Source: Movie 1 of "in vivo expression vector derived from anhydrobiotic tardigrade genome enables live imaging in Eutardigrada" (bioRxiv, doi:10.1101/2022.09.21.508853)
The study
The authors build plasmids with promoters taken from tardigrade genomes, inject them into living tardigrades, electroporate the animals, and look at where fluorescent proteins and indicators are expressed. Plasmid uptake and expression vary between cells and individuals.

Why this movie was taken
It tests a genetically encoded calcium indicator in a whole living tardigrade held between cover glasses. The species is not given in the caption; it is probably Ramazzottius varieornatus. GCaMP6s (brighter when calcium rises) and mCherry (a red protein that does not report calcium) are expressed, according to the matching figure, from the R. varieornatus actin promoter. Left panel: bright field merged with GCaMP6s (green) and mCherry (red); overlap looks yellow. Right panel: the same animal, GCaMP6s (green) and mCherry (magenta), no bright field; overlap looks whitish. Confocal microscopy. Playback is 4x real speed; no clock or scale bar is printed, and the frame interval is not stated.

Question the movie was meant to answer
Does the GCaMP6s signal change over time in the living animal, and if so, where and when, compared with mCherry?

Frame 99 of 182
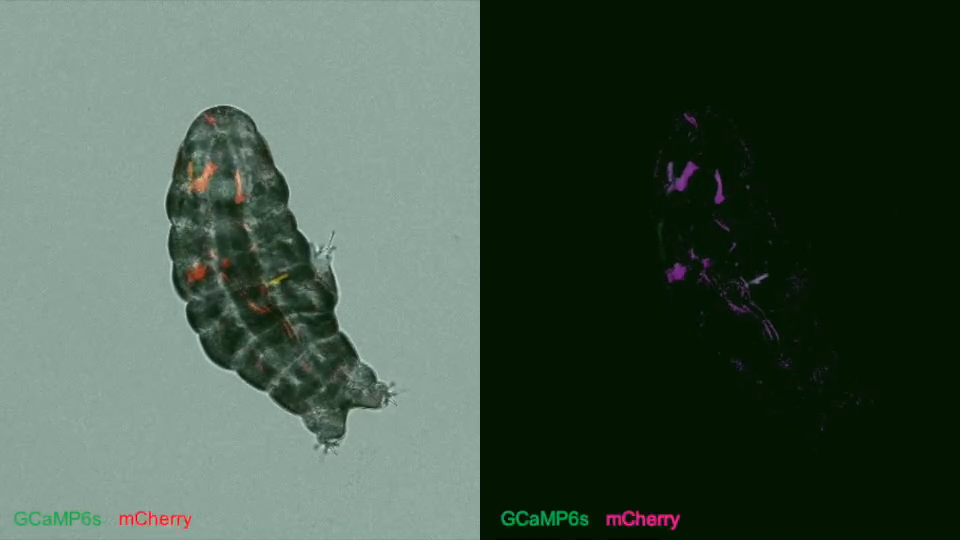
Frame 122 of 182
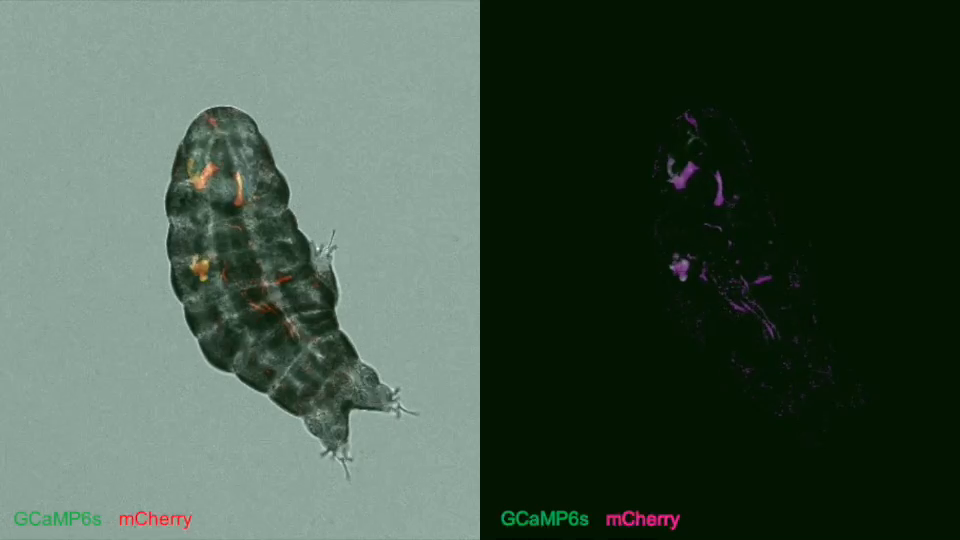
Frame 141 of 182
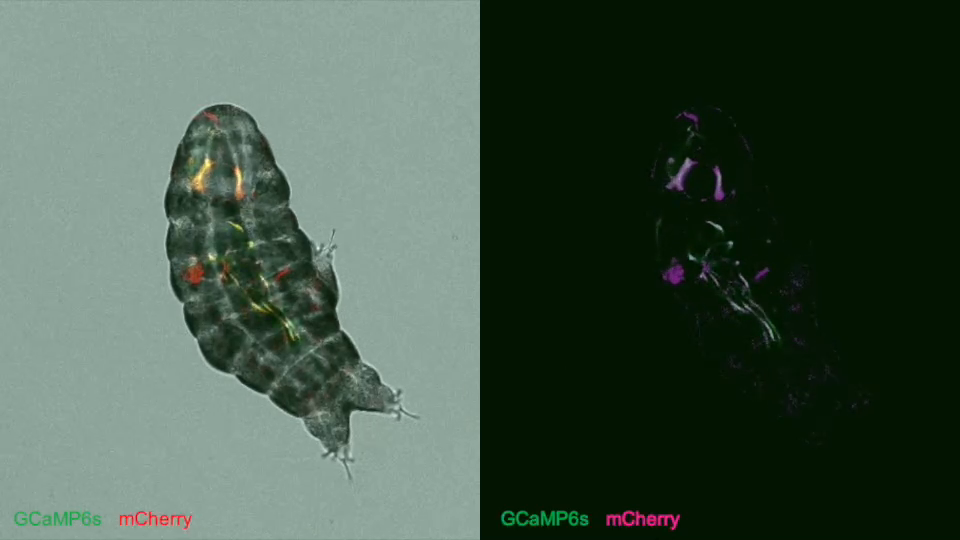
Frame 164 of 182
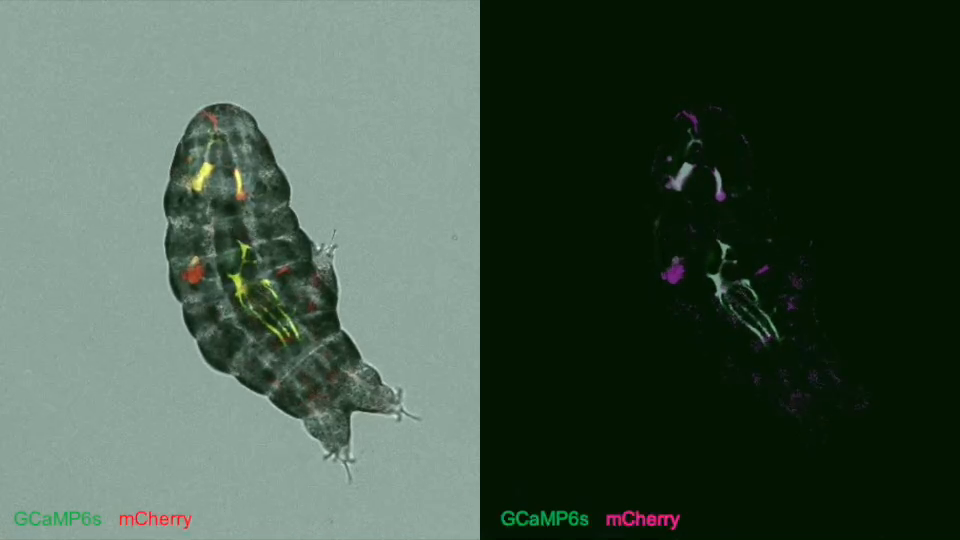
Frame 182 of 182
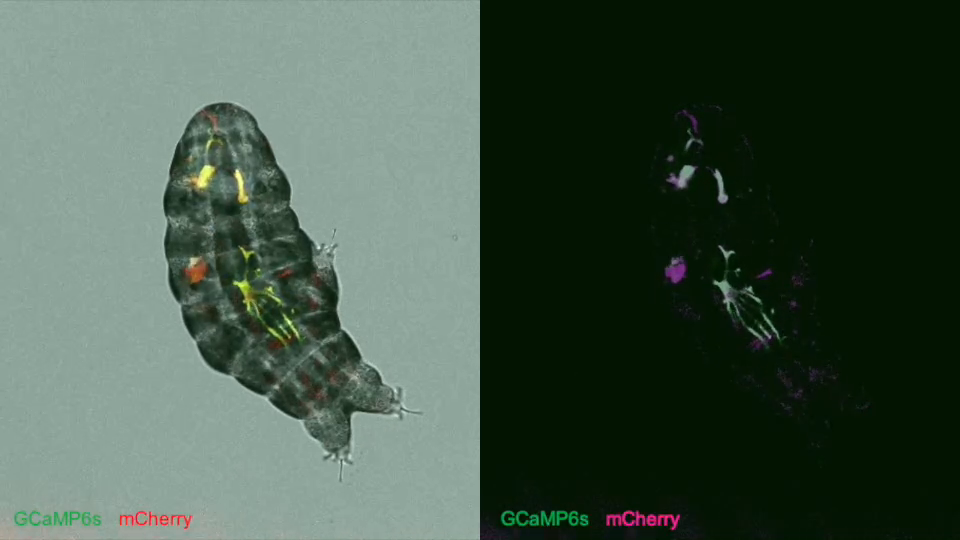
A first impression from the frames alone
A putative neuron holds its calcium high while it shortens and lengthens repeatedly inside a still body. Seen: the strands are mCherry-dominated for most of the movie. They become GCaMP6s-rich around frames 140-145 and never return to low signal. The front branches then pull back and merge into a thick junction, partly reach forward, pull back again (about 171-176) and reach forward once more, while the rear ends, body outline and legs hardly move. Known: muscle shortens when calcium rises, whereas a neuron normally moves only if its surroundings move it. Inference: the network could be a neuron on a moving gut or gonad, or a branched contractile cell on an internal organ. A visceral contractile cell would challenge the reported neuronal identity. Shortening and lengthening under a steady signal would fit a slow indicator that hides individual calcium cycles.

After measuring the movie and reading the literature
A tardigrade cell labelled neuron shortens like muscle
In one nearly still, living tardigrade, a branched network over the gut that the authors call a neuron brightens with calcium and then shortens by about 30% in three pulls, which suits a gut muscle better than a nerve cell, although no marker has tested that.

What is missing comes first. No muscle or neuronal marker and no depth series exists for this cell, so its identity cannot be settled from the movie. Everything below is one network in one animal, with one calcium rise and three pulls.

The network the authors point to as a neuron is a set of dim strands over the gut for 130 frames. GCaMP then rises, half-way at frame 141 and two frames earlier in the rear, and remains 4.5-5 times baseline to the end. Movement starts at frame 149. The network shortens in three pulls with partial re-lengthening between, from about 124 to 84 pixels, its rear end fixed. Landmarks in the rear strands also close up by about 30%, so this is not only the front branches withdrawing. Head and flanks move at most a pixel.

The 'steady calcium' half of the observation is only partly supported. Signal stays high, but bright pixels crowd against a probable display ceiling. Measures of calcium against length disagree: near-ceiling pixels follow shortening (r=0.88), rear strands do not (r=-0.06), and the colour ratio goes the other way (r=-0.82). Whether each pull has its own calcium pulse is unknown.

I favour a branched gut muscle (about 62%). Calcium comes before movement; the whole network shortens; visible texture beside it moves only 0-2 pixels; the actin promoter mostly labels muscle; and a similar hub with rearward strands is seen in 3 of 4 R. varieornatus actin-promoter stills, two of them labelled neuron. It was not seen in 2 H. exemplaris animals.

A neuron carried by unlabelled muscle remains a serious rival (about 22%). The gut-wall matches are the poorest in the set, and a motor neuron would also brighten before movement. Tardigrades have a stomatogastric ganglion. Tilt is less likely, as it needs about 47 degrees with everything sharp, but strand spacing does change. The head muscles were not measured as a control for muscle shortening.

The paper reports the calcium rise and calls the cell a neuron; I found no mention or plot of the shortening. The nearest opened work, PMC6837179, refers to visceral muscle in tardigrades as a known type. What is left as new is the measured shortening and the doubt about identity. The journal version was unreadable, so priority is not secure. F-actin and neuronal labelling of the same cell after fast, unsaturated 3D imaging would decide.

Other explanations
1. Neuron carried by a moving gut or gonad, about 22%. For: the authors call it a neuron; unlabelled muscle could do the pulling; a motor neuron would also show calcium before movement, so timing does not exclude it; the gut-wall match is weak. Against: adjacent texture shows no 20-37 px movement.
2. Tilt or focus change, about 9%. For: single plane, no z; strand spacing changes. Against: 32% by tilt alone needs about 47 degrees, roughly 70 um or more of depth, with strands staying sharp (geometry inferred).
3. Muscle of the ovary or another organ, or a non-muscle contractile cell, about 6%: position does not separate these well.
4. Display artefact, repeated frames or drift as the source of the shortening, about 1%: near-repeats occur only about every 15 frames, rear ends and body are fixed, several landmarks move together.

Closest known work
Nearest opened: PMC6837179 (H. exemplaris leg muscle; one passage read). Same: refers to Walz's somatic and visceral muscle types in tardigrades, so visceral muscle is known. Differs: fixed tissue, no live calcium or movement of this network. Left as new: the identity question about this 'neuron' and its measured shortening after a calcium rise.
Others: PMC9945988 (PNAS version), not readable. PMC10691217 and PMC10691207 (letter and reply), read in full: tissue specificity and CAHS filaments, not the neuron. PMC11609603, passages read: muscle expression, no calcium. PMC6836549, passages read: somatic, pharyngeal, leg muscle; no match for visceral or midgut. PMC4458024, passages read: trunk ganglia and a stomatogastric ganglion, which keeps a gut neuron possible. PMC11879619, passages read: PDF receptor in digestive tract. PMC6244646, keyword search only, no match for muscle. A calcium-imaging search returned no other tardigrade GCaMP paper.

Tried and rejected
Bright-field optical flow gave medians under 1 px but had no positive control; replaced by masked block matching with an injected shift. Colour ratio as a calcium level: rejected, mCherry rises with green. A calcium cycle for each pull: undecided, measures disagree in sign. 'Front branches only': rejected, rear strands shorten too. Movie 2 as a repeat: unresolvable. My first draft called the pre-event length constant and steady calcium disproved; both were too strong and are corrected here.

